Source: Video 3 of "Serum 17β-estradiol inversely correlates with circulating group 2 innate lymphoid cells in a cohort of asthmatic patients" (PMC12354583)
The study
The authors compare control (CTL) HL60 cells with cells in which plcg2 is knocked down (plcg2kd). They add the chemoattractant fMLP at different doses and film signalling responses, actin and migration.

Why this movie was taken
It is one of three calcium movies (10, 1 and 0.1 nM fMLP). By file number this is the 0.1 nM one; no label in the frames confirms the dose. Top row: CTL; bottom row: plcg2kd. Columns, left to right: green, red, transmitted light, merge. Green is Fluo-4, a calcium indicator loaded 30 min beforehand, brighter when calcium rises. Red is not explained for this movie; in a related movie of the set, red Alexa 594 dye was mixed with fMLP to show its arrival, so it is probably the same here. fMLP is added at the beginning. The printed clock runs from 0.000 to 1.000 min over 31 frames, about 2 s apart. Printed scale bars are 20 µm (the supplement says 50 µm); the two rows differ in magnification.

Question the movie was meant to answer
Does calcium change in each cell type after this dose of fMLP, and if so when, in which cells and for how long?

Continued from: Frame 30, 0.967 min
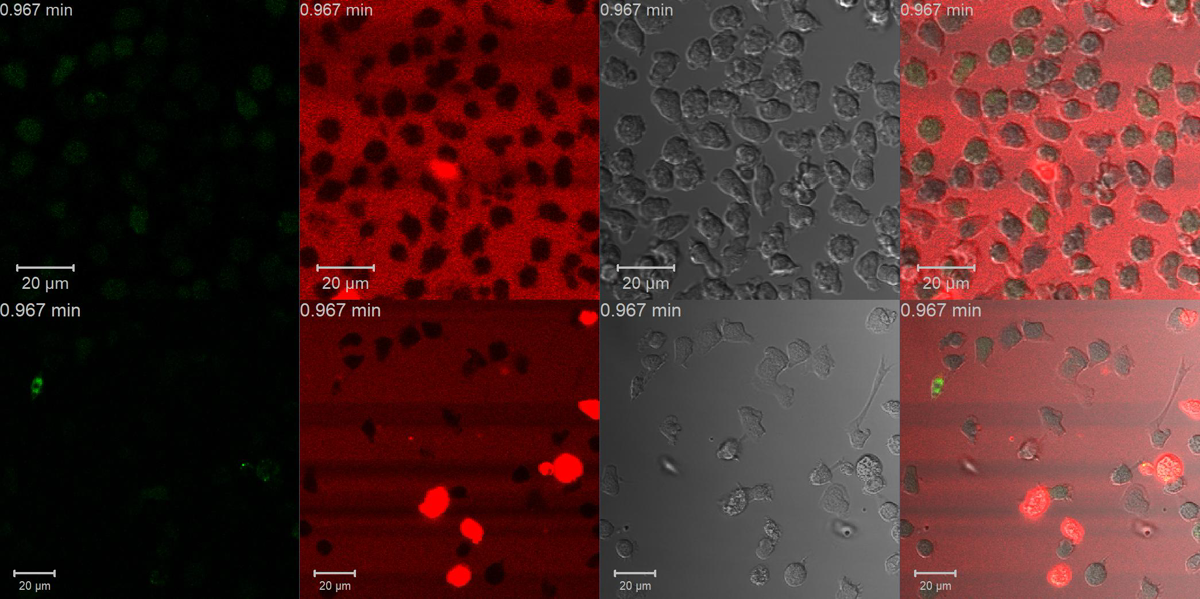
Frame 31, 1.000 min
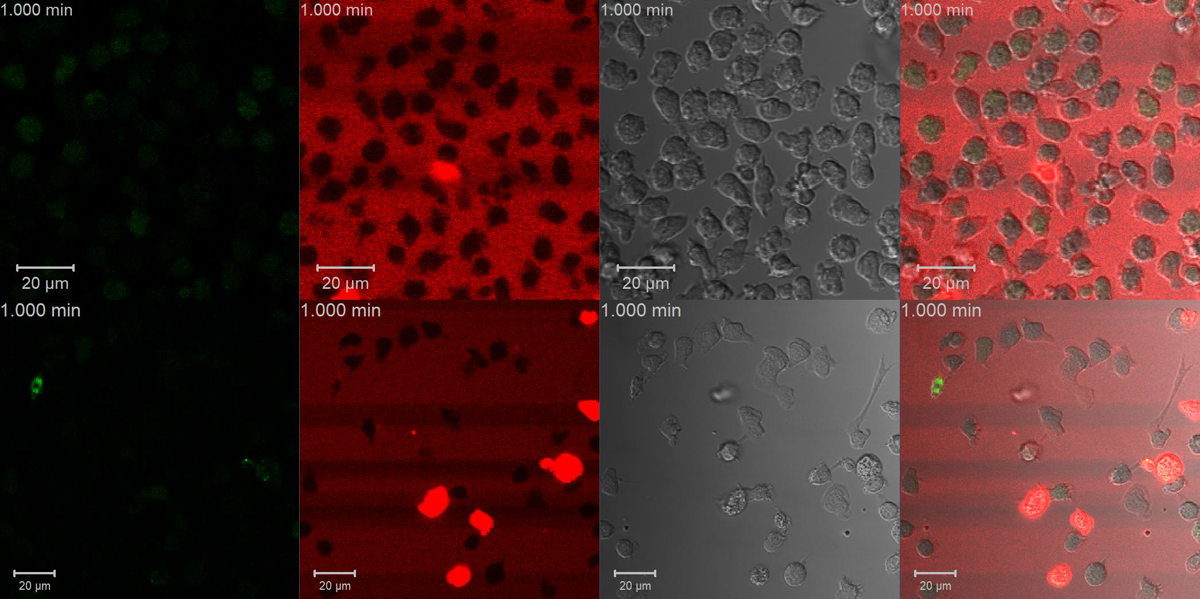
Neither population launches a population-wide calcium burst by the end of the film, about 58 s after dye arrival, and little changes in this last 2 s. Control cells keep their low, uneven Fluo-4 while many retain ruffled or irregular outlines. In the knockdown field the late responder is close to baseline, whereas the small cell that brightened with the focus shift is still bright after about 34 s. With no sign of clearance, that cell is better explained by dye load and focus, a slow leak or damage than by fMLP, though sustained entry is possible.

The best knockdown evidence is the early group, one strong and three weaker transients that began within about 4 s of dye arrival and had largely recovered within 12–16 s, plus one late transient of 12–14 s. If the dose is 0.1 nM, FPR1 input probably reaches the store-release threshold in only a few cells. The early rises show that some knockdown cells can still release calcium, but they do not show a difference between the populations: control cells were being displaced and were partly out of focus in just those seconds, and later responses were not recorded.

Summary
FMLP binds FPR1 on neutrophil-like cells, and Gi then activates phospholipase C. The IP3 it makes releases ER calcium, which store-operated entry can prolong and pumps clear. Dye, presumably carrying fMLP, reached the cells at about 0.033 min, and the flow displaced control cells and washed many loosely attached knockdown cells away. Neither population produced a population-wide calcium burst in the next 58 s or so. Control cells kept low, uneven Fluo-4, and their modest brightening mostly accompanied settling into focus. In the knockdown field a small group responded almost together within about 4 s of dye arrival: a compact cell beside a leaky, dye-filled cell rose about threefold by 0.100 min, and a spread cell, a tailed cell and a small cell beside a second leaky cell rose more weakly, peaking at about 0.167 min. All had largely recovered by 0.300–0.367 min. One cell in the upper cluster fired late, rising at 0.733–0.767 min and fading by 0.967 min. Another small cell stayed bright from 0.433 min to the end, but it brightened during a focus shift and is not a secure signal. Meanwhile, cells in both populations reshaped without concurrent Fluo-4 rises. Receptor input was probably too weak to trigger store release in most cells.

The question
The movie answers this partly. Control cells show no clear calcium change through 1.000 min, although early displacement and focus could hide weak responses in just the seconds when knockdown cells fired. The same approach does detect responses in the companion movies, presumably at 10 and 1 nM: several-fold rises begin within about 2–8 s of dye in 10 of 13 and at least 9 of 25 control cells that could be followed. The knockdown panels of those two movies appear to be the same recording, so they give no knockdown dose series. Here most knockdown cells stay near baseline. Four give early transients, starting by 0.100 min, peaking at 0.100–0.200 min and ending within 12–16 s, and one gives a late transient of 12–14 s. The close timing of the early group points to the addition of fMLP, but flow or contents from damaged cells could also trigger it. The sustained signal visible at 0.433, 0.700 and 1.000 min is doubtful. The movie shows that some plcg2 knockdown cells can still raise calcium; with nearly unresponsive controls, it cannot show whether PLCγ2 is needed or whether its loss enhances signalling.

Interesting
First, cells remodel without a concurrent visible calcium rise. One knockdown cell flattens into a broad disc between 0.067 and 0.300 min with no Fluo-4 increase, the spread cell in the upper cluster becomes more compact after its transient is over, and some control cells become elongated. Shape change may need less receptor input than store release. I am confident of the reshaping but not its cause; vehicle-only flow, an FPR1 blocker and simultaneous actin and calcium imaging would test this.

Second, the knockdown field loses many round cells at dye arrival and retains several leaky, dye-filled ones. Weaker adhesion or survival is possible, but cell density, handling and flow may differ, so confidence is low. Matched shear-detachment and viability assays, with plcg2 rescue, would help.

Third, two of the four early responders touch leaky cells and a third lies near one. ATP or other released contents could therefore have added to their transients, but the spread cell and the late responder lay far from the large leaky cells. Apyrase, purinergic-receptor blockers or laser damage to single cells would test this.

